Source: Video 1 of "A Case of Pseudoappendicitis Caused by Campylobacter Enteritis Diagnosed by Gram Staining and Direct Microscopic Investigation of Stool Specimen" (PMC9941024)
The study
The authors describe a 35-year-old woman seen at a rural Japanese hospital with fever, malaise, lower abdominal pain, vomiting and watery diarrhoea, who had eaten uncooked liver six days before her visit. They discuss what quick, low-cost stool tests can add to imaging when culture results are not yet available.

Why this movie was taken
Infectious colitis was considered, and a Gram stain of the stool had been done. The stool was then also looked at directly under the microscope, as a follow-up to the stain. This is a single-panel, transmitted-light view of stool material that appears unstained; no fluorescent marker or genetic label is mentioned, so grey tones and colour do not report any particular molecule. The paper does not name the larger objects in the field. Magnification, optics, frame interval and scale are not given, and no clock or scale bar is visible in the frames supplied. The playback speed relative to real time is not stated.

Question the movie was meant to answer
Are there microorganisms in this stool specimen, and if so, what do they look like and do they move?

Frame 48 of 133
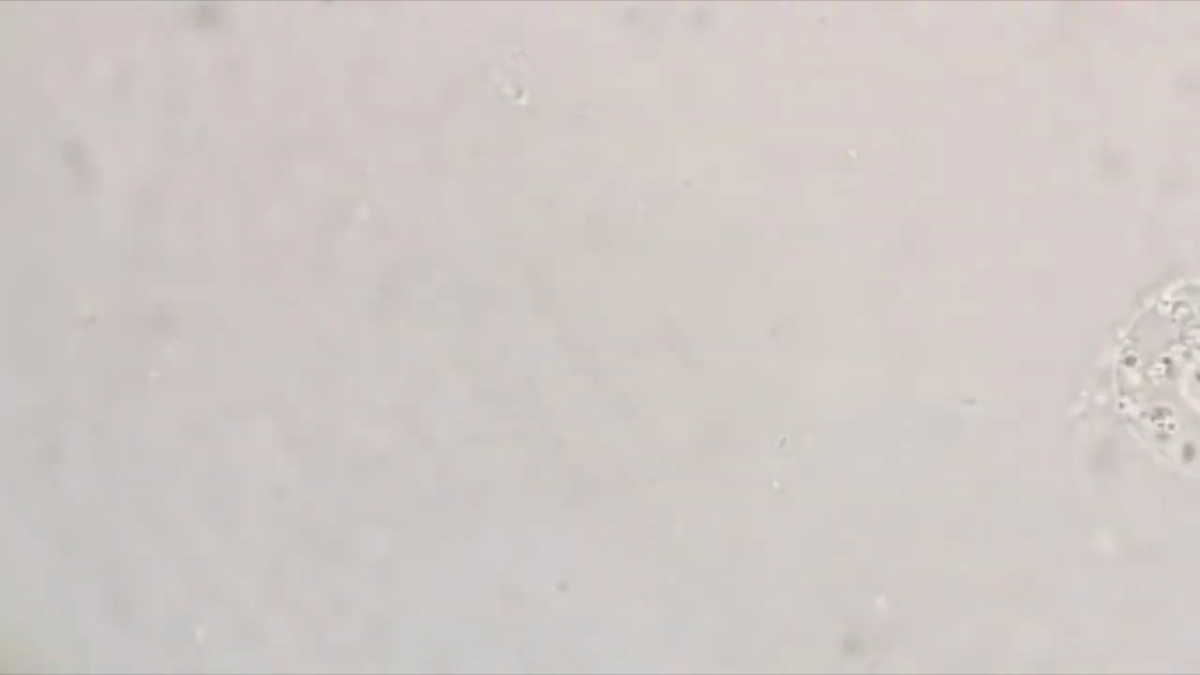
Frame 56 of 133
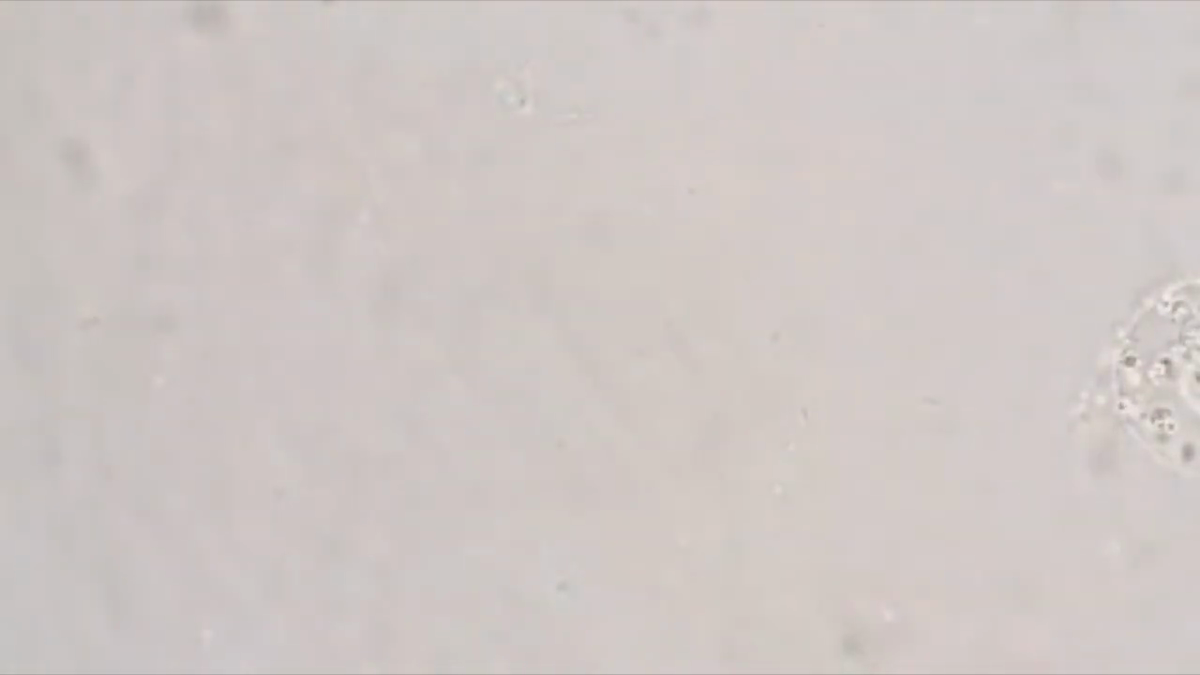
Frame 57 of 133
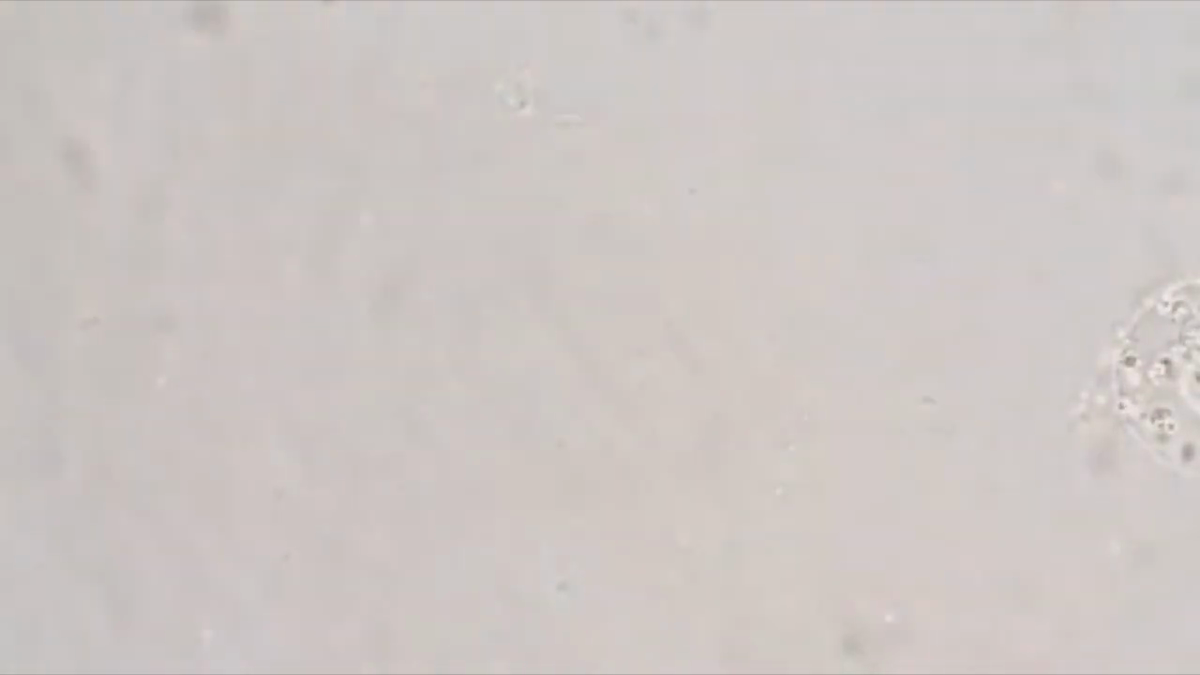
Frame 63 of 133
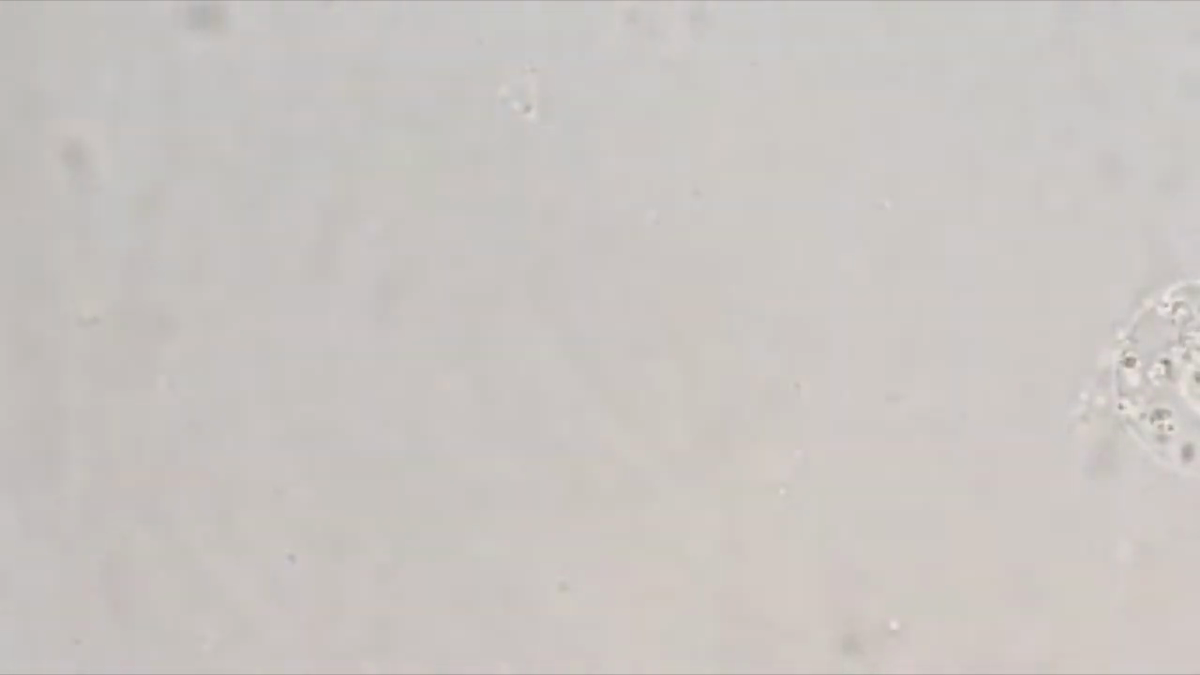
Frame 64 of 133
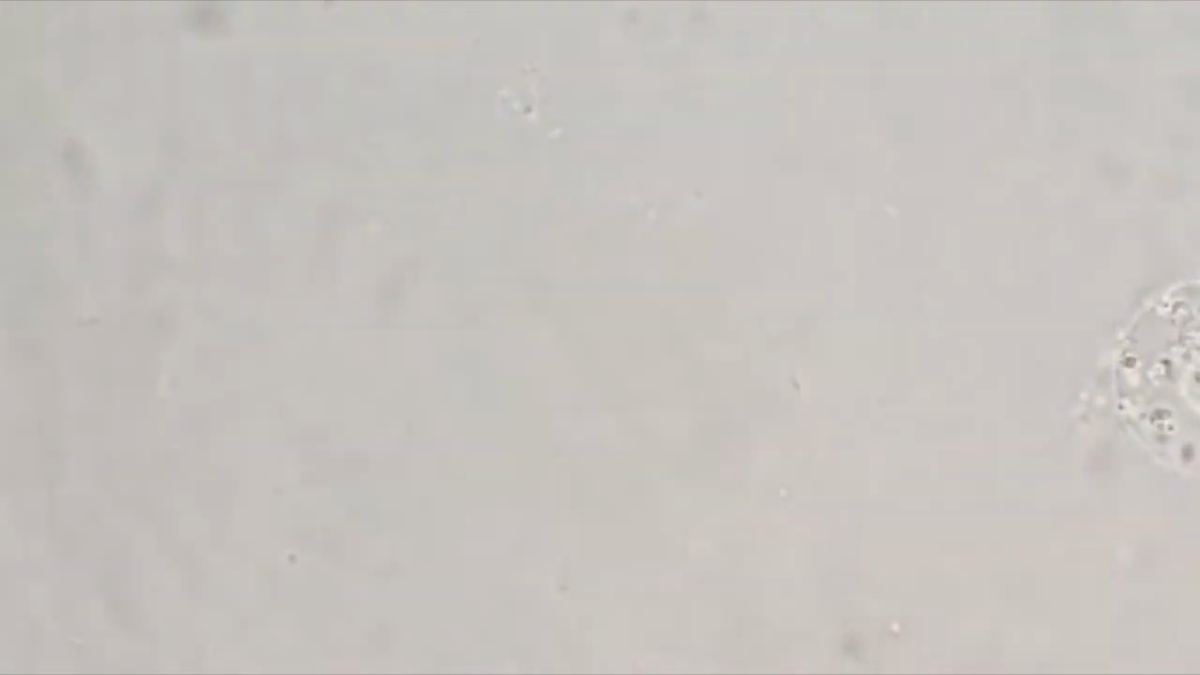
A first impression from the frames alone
The candidate swimmers head in different directions, which one drift or one counterflow does not easily explain. Seen: passive-looking bodies (the loose clump, a bright speck in open fluid, a bright body near the bottom of the field) share one oblique drift, toward the large body's side and downward. The rod near the large body (about 38-63) travels almost level, away from that body. The second dark rod in open fluid (about 48-69) travels mainly upward. The far-edge rod (about 112-116) runs level out of the field, and the rod from the large body's rim (about 97-127) goes mainly downward. Inference: a return flow at another depth should carry neighbouring rods roughly parallel and opposite to the drift. The first two rods are fairly close and overlap in time, yet their headings differ by about a right angle. This supports independent self-propulsion more strongly than any single track in the notes. The downward rod is the weakest case because its heading overlaps the drift.

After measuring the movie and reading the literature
Some rods in stool move against the drift
In this stool video debris drifts slowly downward, while three of six tracked rod-shaped bodies travel left or up and all six outrun the debris, which fits swimming bacteria better than a current, although no killed-cell control exists.

No killed-cell, bead or second-movie control exists, so the cause of motion can only be inferred. The first reader argued that rods in this unstained stool swim because they head in different directions through one drift.

Debris does drift downward, mostly to the right, at about 0.7-0.8 pixels per frame on average. It is not perfectly uniform: one body goes down and left, another hardly moves, and after frame 98 the whole image slides left by 7-12 pixels, fixed smudges included.

I tracked six rods. Three of six have net headings outside the debris range: two go left and one goes up. The other three overlap the drift in direction. All six beat the fastest of nine tracked passive bodies over matched short windows: 3.2-11.1 against 2.55 pixels per frame. The lowest, beside the clump, does so narrowly, and the upward rod rests on one window. The rods were chosen as movers, so these comparisons are descriptive.

The observation needs corrections. The upward rod was spliced from two bodies; it is secure only in frames 56-66. The compared pair differs by about 61 degrees, not a right angle. The rim rod, called weakest, is among the most informative.

The stronger evidence lies within single rods. The rim rod slides left, turns down, stalls for about seven frames, then runs. The edge rod hovers, then crosses 87 pixels almost straight. During these two pauses the long axes already pointed along the coming run within 1 degree; two other rods, less cleanly paused, gave 14 and 20 degrees. Against this, the rod beside the clump swung its axis as it left, and two passive bodies also showed small angles between axis and motion. Stalling before a run was seen in two of six rods, and a clear turn in one.

Drift, counterflow, image shift or Brownian jitter would each have to explain leftward dashes several times faster than any debris, and a rod that turns and stalls. Independent swimming is simpler, about 90% for the three best rods and less for the rest. Not shown are species, corkscrew shape, flagella, reversals and real speed.

The paper already reports corkscrew-moving bacteria, without tracks or a drift test; its one figure is a stained still. Run-and-turn movement fits C. jejuni in culture and other motile bacteria too. Separating swimming from drift by tracks is established. What remains new is a measurement on one clip, which mainly supports the authors' own statement.

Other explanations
1. Drift, or counterflow at another depth: about 5%. For: drift is real and not uniform, passive speeds span 0 to 2.55 px/frame, one passive-looking body goes down-left, and 3 of 6 rods overlap the drift heading. Against: R1 and R5 move left far faster than any passive body; R4 turns and stalls; R1 and R2b differ by about 61 deg.
2. Brownian motion: about 1% for the runs. For: slow phases jitter (R5 net/path 0.35-0.38). Against: R1 net/path 0.96, R5 dash 0.99.
3. Compression artefact or false linking: about 3% for the whole claim. For: one of the reader's links was wrong; blocks freeze and jump; R2b is faint; R6 is broken by gaps. Against: R1, R3, R4 and R5 can be followed frame to frame, median peak 8-13 grey levels against quiet-patch sd 0.45.
4. Image shift: real after frame 98 (7-12 px left), rejected as cause, since it is too small and slow and fixed objects share it.
5. Local eddy round the large body or clump: about 1%, could matter for R4 or R6 only.
6. Motile bacteria other than Campylobacter: not excluded, and compatible with self-propulsion.

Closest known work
Nearest: PMC9941024 (opened, the source): says the bodies are moving corkscrew bacteria; does not test against drift. 
PMC7332011 (opened, passages): C. jejuni darting, short runs and reversals, about 25 um/s in broth. Same: runs and direction changes. Differs: labelled cultured cells with scale; I cannot show reversals or um/s. 
PMC5069736 (opened, passages): directed motion separated from Brownian motion by tracks and speed, including swimming superimposed on drift. Same logic, other samples. 
PMC10790790 (opened, passages): C. jejuni velocity and viscosity; no stool in the passages read. 
PMC12423643 (opened, passages): swimmer dwell times at surfaces; not this setting. 
PMC10000277 (opened, passages): stool Gram microscopy for Campylobacter; passages concern stained shape, not motion. 
Left as new: only the measurement of headings against debris in this one clip.

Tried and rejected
Contrast view washed out. Phase correlation was replaced by template matching, which confirmed a late leftward shift I had first put down to brightness. Unsupervised tracking: 427 tracks, mostly block noise and edges, rods fragmented; used only for 11 hand-picked passive tracks. My earlier statement that no passive body goes left was wrong and is withdrawn. The resampling of headings (rod resultant 0.33 against a minimum of 0.79) is weak because rods were selected as movers and R2b was included. R2a (max 1.2 px/frame) and R6 before frame 98 (2.0) did not exceed the passive maximum of 2.55. Linking R2a to R2b: rejected. Looping of one rod beside the clump: not secure across 39-69 and 99-109. Exact duplicate frames: none. Speed in um/s: impossible. Literature searches gave no paper tracking Campylobacter in fresh stool.

